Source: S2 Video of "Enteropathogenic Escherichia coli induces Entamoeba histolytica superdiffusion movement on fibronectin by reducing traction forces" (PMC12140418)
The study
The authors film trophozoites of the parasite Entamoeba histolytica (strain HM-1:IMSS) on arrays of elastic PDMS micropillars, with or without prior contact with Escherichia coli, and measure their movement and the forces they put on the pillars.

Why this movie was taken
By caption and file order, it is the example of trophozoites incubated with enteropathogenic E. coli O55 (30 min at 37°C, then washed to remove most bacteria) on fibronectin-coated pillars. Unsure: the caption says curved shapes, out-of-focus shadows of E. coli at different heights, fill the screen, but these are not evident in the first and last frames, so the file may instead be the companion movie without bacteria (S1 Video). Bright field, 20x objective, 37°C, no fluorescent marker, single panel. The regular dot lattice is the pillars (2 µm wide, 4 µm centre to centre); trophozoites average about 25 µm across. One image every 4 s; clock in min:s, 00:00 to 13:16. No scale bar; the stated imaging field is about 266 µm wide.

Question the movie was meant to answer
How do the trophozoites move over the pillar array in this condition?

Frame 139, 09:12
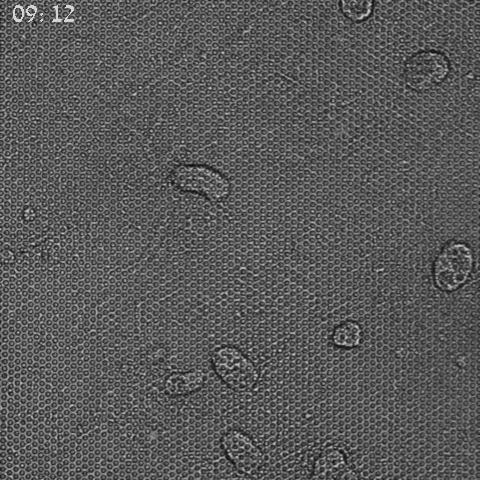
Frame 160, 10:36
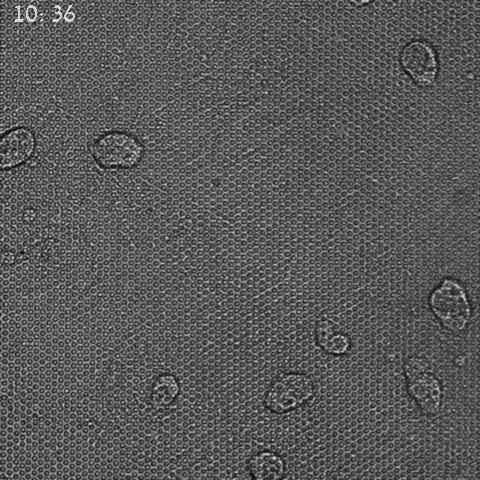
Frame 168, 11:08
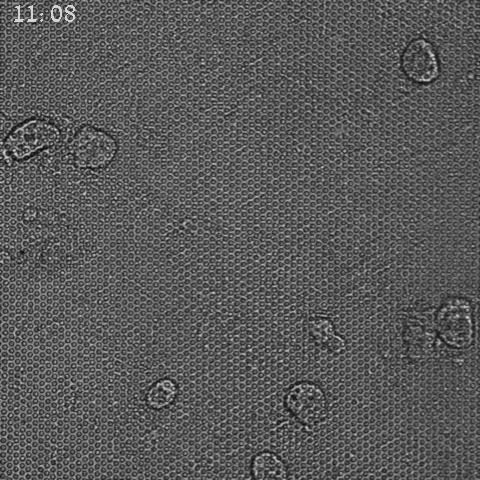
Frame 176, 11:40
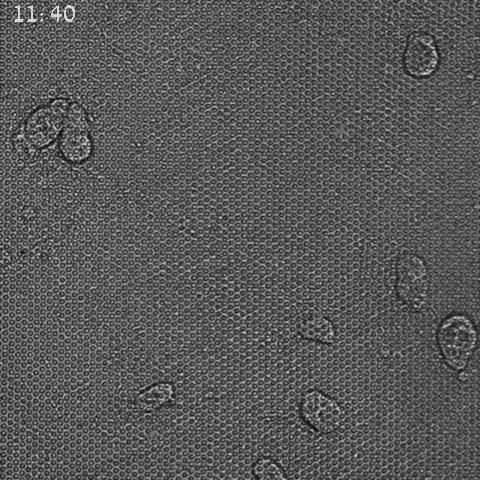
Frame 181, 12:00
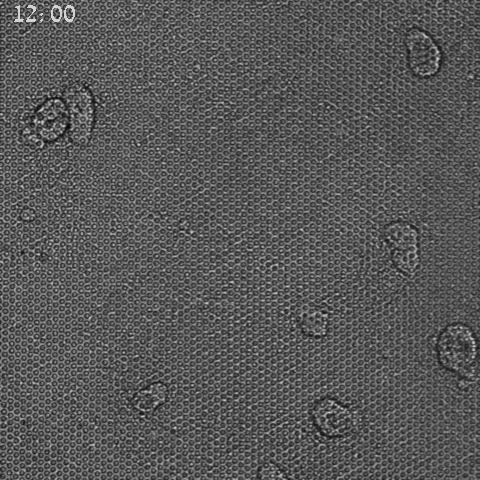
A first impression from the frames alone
One amoeba is in a distinct fast, faint-outlined mode that speeds up through contact and turns. Seen: by the note measurements this cell runs at about 47 µm/min (to 10:36), then roughly 50-60 and finally about 69 µm/min, while most neighbours stay near 12-30. Brushing past another amoeba and turning do not slow it. Its outline repeatedly fades so that pillars show through (11:08, 11:20, 12:20, 13:16) while neighbours stay sharp in the same frame. Inference: it may be a thinned, flattened or less adherent state, not just the upper tail of ordinary crawling. If flattening goes with speed, pillar forces could differ qualitatively between fast and slow cells, and a population mean would hide this. Rods around the cell could also break up its outline.

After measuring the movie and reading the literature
One fast amoeba looks fainter than its neighbours
One amoeba crosses the pillar field about twice as fast as the next fastest cell and has a low-contrast interior, but its speed lies at the top of a range the authors already plot, slower cells have equally weak outlines, and nothing in the movie shows that it is flattened or in a separate mode.

What this movie cannot test comes first: cell height, contact area and adhesion are not visible in brightfield, pillar force under cells could not be read reliably, and one fast cell cannot support a two-cluster test.

The movie is the E. coli O55 condition: rods move throughout the median-subtracted frames and are absent from S1.

The speed claim holds for 1 cell. It runs at about 49 um/min, then 52-59, and finally 69 over the last 40 s. Its 20 s speeds (5th percentile 44) lie above the maximum (40) of all 11 other single-cell tracks; the next fastest median is 28. None of 9 full-length tracks without bacteria has a median above 8. One contact does not slow it (54 before, 55 during, 63 after) and turning is unrelated to speed, although it dips to about 40 just before contact. That contact speeds it up is not shown.

The faintness claim holds in part. The interior is the plainest of the tracked cells, and whole-cell contrast was lowest of the simultaneous cells in 31 of 46 frames. The outline is another matter: it is shallower than in nine tracks but matched or undercut by two slow ones, and was shallowest in only 23 of 49 frames. Bacterial texture around it is ordinary, pillar focus is stable and its area is ordinary.

The proposed flattened mode is not supported. Two of 11 other tracks lose interior contrast as they speed up; nine show no clear link and one of these leans the other way. Within the fast cell, whole-cell contrast falls with speed but interior contrast does not. Across cells the relation is not significant.

The paper supplies the ordinary context. O55 speeds form one broad violin with a tail to about 1 um/s, where this cell sits, and S3 Fig shows several tracks that fast. Fig 5 plots speed against traction cell by cell and finds a negative relation, up to about 0.5 um/s, so the worry that a mean hides it is only partly answered. O55 cells have lower adhesions, taller upper F-actin and a smaller, though widely overlapping, basal contact ratio on flat plates. The spread fan form of this amoeba is slower, not faster.

Best reading: the fast tail of known low-adhesion, lobe-driven migration, about 70%; the adhesion and lobe mechanism is inferred. The plain interior could reflect contents, height or focal position. Contact trajectories were left out by the authors, so passage through contact was not in their data, but here it is one cell. A confocal membrane label across the full speed range would settle the height question.

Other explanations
1) Distinct thinned or flattened mode (about 10%). FOR: lowest interior contrast; whole-cell contrast falls with speed in the focal cell (rho -0.38, shift p about 0, n=46 frames); interior contrast falls with speed in 2 of 11 other tracks (6 and 14; -0.59, -0.61). AGAINST: in the focal cell INTERIOR contrast is not linked to speed (rho -0.19, shift p 0.32). 9 of 11 other tracks show no clear link: one leans for (track 1, -0.44, p 0.08), one against (track 18, +0.48, p 0.07). Across cells -0.47, p 0.12; without the focal cell -0.32, p 0.35. Outline is no weaker than in slow tracks 4 and 18. Area is not raised. O55 cells have taller upper F-actin (Fig 7B).
2) Different contents or physiological state (about 13%). FOR: low texture persists from entry. Not testable without labels.
3) Overlying rods as main cause (about 6%). FOR: may explain single frames such as 168. AGAINST: background texture around it is ordinary, 4.50-4.55 against 4.1-4.9, and rods should add texture.
4) Focus drift or motion blur (about 1%). AGAINST: simultaneous neighbours are sharp; lattice power stable within about 10%. Exposure time was not found in the Methods passages read.

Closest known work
NEAREST: PMC12140418 (source, opened): same organism and condition; plots the fast tail and the speed-traction anticorrelation. Left as new: low interior contrast and unslowed passage through one contact, in one cell.
PMC11302856 (passages opened): E. histolytica elongated form moves faster and pressure-driven; fan-shaped form on fibronectin moves laterally and more slowly. Same: mode linked to shape and speed. Differs: flat glass, no bacteria; the spread form is the SLOWER one, against flattening going with speed.
PMC4328143 (passages opened): zebrafish progenitors switch to fast stable-bleb migration. Same idea of a distinct fast amoeboid mode. Differs: other organism, needs confinement, 17 um/min.
PMC10202939 (abstract only): fast amoeboid cancer cells with low adhesion and traction.
PMC6117912, PMC7407079 (abstract only): Entamoeba protrusions and motility; no match in the abstracts.

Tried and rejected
1) Lattice lock-in visibility for 'pillars show through': focal 0.89-0.92, others 0.81-1.00. It did not separate cells of visibly different sharpness, so the null is uninformative.
2) Lattice-phase pillar displacement: focal 0.29-0.30 um, others 0.26-0.59, background 0.09-0.11. Contaminated by cell texture, no force control; no force claim.
3) Speed against contrast across cells: not significant.
4) Speed against interior contrast within the focal cell: not significant.
5) Outline depth as a unique mark of the fast cell: rejected; slow tracks 4 and 18 are equal or weaker.
6) Speed against area: rho 0.79 over 12 tracks, but the focal area is ordinary, so size does not explain it.
7) Two-cluster test: not possible with 1 fast cell; Fig 3C points were not digitised.

